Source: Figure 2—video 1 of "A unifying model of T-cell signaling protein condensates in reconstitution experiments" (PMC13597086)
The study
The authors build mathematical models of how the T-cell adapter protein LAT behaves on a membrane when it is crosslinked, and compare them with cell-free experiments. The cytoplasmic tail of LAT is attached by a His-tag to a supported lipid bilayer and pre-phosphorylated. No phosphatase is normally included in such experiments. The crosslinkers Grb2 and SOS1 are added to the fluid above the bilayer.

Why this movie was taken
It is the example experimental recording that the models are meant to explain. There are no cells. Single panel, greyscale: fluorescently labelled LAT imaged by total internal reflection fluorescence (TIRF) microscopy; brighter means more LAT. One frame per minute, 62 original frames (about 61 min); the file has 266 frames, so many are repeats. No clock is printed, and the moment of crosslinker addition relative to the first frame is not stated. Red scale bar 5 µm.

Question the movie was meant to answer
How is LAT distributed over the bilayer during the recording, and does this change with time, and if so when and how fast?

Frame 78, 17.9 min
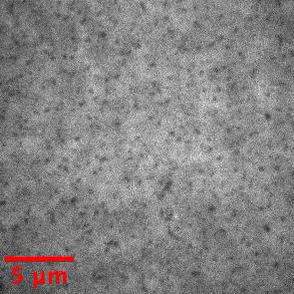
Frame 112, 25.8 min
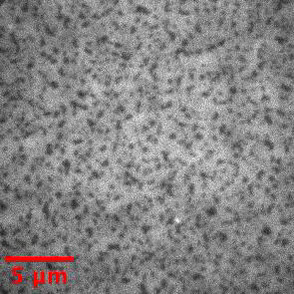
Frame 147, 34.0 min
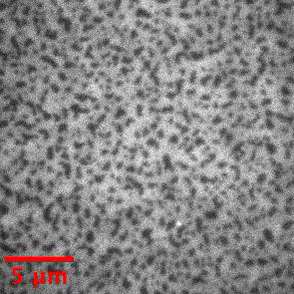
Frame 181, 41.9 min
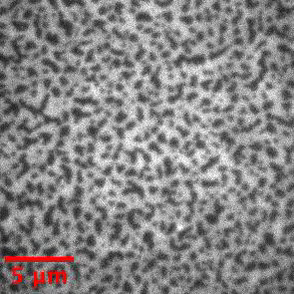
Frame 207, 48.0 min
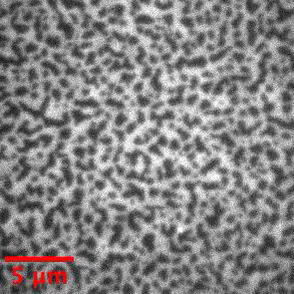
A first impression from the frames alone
LAT separates inside out: gaps open in a continuous dense layer, then merge until only a labyrinth remains. The frames show small dark gaps appearing in an otherwise continuous LAT layer, becoming dense throughout, lengthening and fusing, with the LAT-rich strands staying connected to the end. Isolated LAT islands that grow and merge never form. A majority phase that begins as the matrix and then thins into a network resembles viscoelastic phase separation, known from polymer and colloid mixtures, in which the slow component carries stress and tears at weak points. This is inference: composition alone (LAT near half coverage) could also give a bicontinuous pattern.

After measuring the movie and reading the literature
LAT layer opens holes that fuse, staying connected
In one movie, a protein layer on an artificial membrane splits by opening small gaps that widen and fuse while the dense part stays largely connected and grows denser; no tearing or recoil is seen, and a simulation with slow diffusion alone can give a similar sequence.

Two tests that the viscoelastic reading needs could not be run: imaging fast enough to catch recoil, and repeats at other LAT densities. A model with elasticity was not built. What follows rests on one movie.

The layer does separate by opening holes. Dark spots stay at noise level for 13 min, multiply from 14-15 min and reach about 300 at 26 min, while bright spots, the control, lag. No isolated LAT islands form first. Holes then fuse: 63 merges to 5 splits, then 33 to 14, and the count falls from 160 to 93.

Three parts of the description need correction. The sudden sharpening at 48 min is a refocus or background change. The end state is not a labyrinth of gaps but 93 separate elongated holes, none above 8% of the dark area. And continuous connection of the LAT-rich phase depends on threshold: the largest piece holds at least 90% in 11 of 13 late images at the automatic threshold, but in 4 of 13 when it is raised 10%. A random pattern of equal texture and coverage would be far less connected at the automatic threshold.

Is this tearing of an elastic network? The pixels do not show it. Local movement over the last 12 min is about 10 nm, without net contraction, by a method that recovers injected flow and contraction. Where bridges vanish, 0 of 73 sites jump by over a pixel, and they move no more than control strands; an injected jump was found at all 73. Bridges fade gradually. Recoil faster than a minute that ends where it began, or strands held by the substrate, would escape this.

A diffusion-only model with a slow dense phase and rising dense-phase density gave holes first, fusion and a connected network in 5 of 5 completed runs. Only 3 of 5 kept bent holes, and all 5 lost more dark area than the movie. It shows that elasticity is not required for the sequence; it does not identify the mechanism.

One measurement goes beyond the legend. From 49 to 61 min LAT-rich area falls 15% while its mean intensity rises 17%, its total constant; dark fraction rises in 12 of 12 steps. The paper calls the pattern near-stationary: positions are, area and density are not. Its own simulation shows late densification.

The source already describes LAT-depleted non-circular inclusions and explains them by slow dense-phase diffusion. The finding is real in part, mostly reported, and its viscoelastic reading stands at about 12%. Its figures and the original 2022 report could not be opened.

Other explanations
1. Viscoelastic phase separation with network stress and tearing: about 12%. For: hole-first onset, a slow phase that stays a network below half the area, its shrinkage and densification (expected of it, established knowledge), and a pattern more frozen than my simulations. Against: no contraction or recoil found. Whole-field local displacement is 0.14 px (about 10 nm) median over 12 min after refocus and 0.27 px over the 12 min before; fitted divergence at most 0.0002. Earlier, over 22-48 min, it is 0.54 px with divergence -0.0022, at low image contrast; a slight early contraction is not excluded. Displacements are correlated between overlapping windows (0.4-0.5), so small smooth motion may exist. At sites where a bridge is lost, 0 of 73 trackable (of 89) moved over 1 px in any minute; median largest step 0.19 px, against 0.20 at 161 control strand points; an injected 1.5 px jump was found in 73 of 73. Injected 0.25 px flow read back as 0.23, a 0.5% contraction as -0.009. Bridges dim gradually (median 122 to 98); in the 18 with a clear drop the largest one-minute fall is 33% of the total, near noise. Limits: one frame per minute, strands near the blur width, and substrate adhesion could suppress motion.
2. Composition alone (symmetric bicontinuous pattern near half coverage): about 7%. Against: the random-field null. For: at a 10% higher threshold the bright phase fragments and a dark piece reaches 47%.
3. Holes templated by bilayer or substrate flaws: about 7% as main cause, plausible contributor. For: some early holes lie along curved lines. Against: holes cover the whole field, and the pre-onset image does not correlate with the final one (0.07 at 12 min).
4. Focus, bleaching, LAT loss or display artefact: about 4%. The 48 min jump is one, but afterwards mean intensity is flat (100.3 to 102.2), edge width steady, and blurring the first sharp frame changes dark fraction only from 0.468 to 0.474.

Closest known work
Nearest opened: PMC13597086, the source. Same: this recording, its LAT-depleted non-circular inclusions, and an explanation by slow dense-phase diffusion. Left as new: only the measured fusion, the absence of recoil, and the continuing compaction.
PMC4238058, nephrin/Nck/N-WASP on bilayers, 2014 (opened, passages): at about fivefold higher density clusters span the field, read as spinodal; links clustering to polymerisation. No hole-first sequence in the passages read.
PMC9181613, EGFR:Grb2, 2022 (opened, passages): describes LAT condensates as a two-dimensional bond percolation network; no hole kinetics found.
Not opened: PMC12636440 (preprint of the source), PMC5703641 (gelation driven by phase separation), PMC6848111 and PMC9867006 (arrested phase separation); search abstracts only. Sun 2022, Huang 2017 and Zeng 2021 are not in the open collection, so the original report of these data is unchecked.

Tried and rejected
A first displacement run failed on a library argument and was replaced by template matching with injected controls. A first set of 3 simulations timed out before the end; it showed holes first too, round at equal mobility. Two slow-ramp runs finished but gave round, grid-faceted holes and are kept as counter-evidence. Hole relaxation was inconclusive: solidity of bent holes rose from 0.71 to 0.81 (n=11), which would speak for slow rounding and against frozen shapes, but selection on low starting solidity biases it. Strand sharpness across 48 min was rejected because of the refocus. Strand width (0.44 to 0.42 µm median) is too near the blur to show thinning. Brightening in the first 10 min (67 to 134) precedes the holes and was not explained.

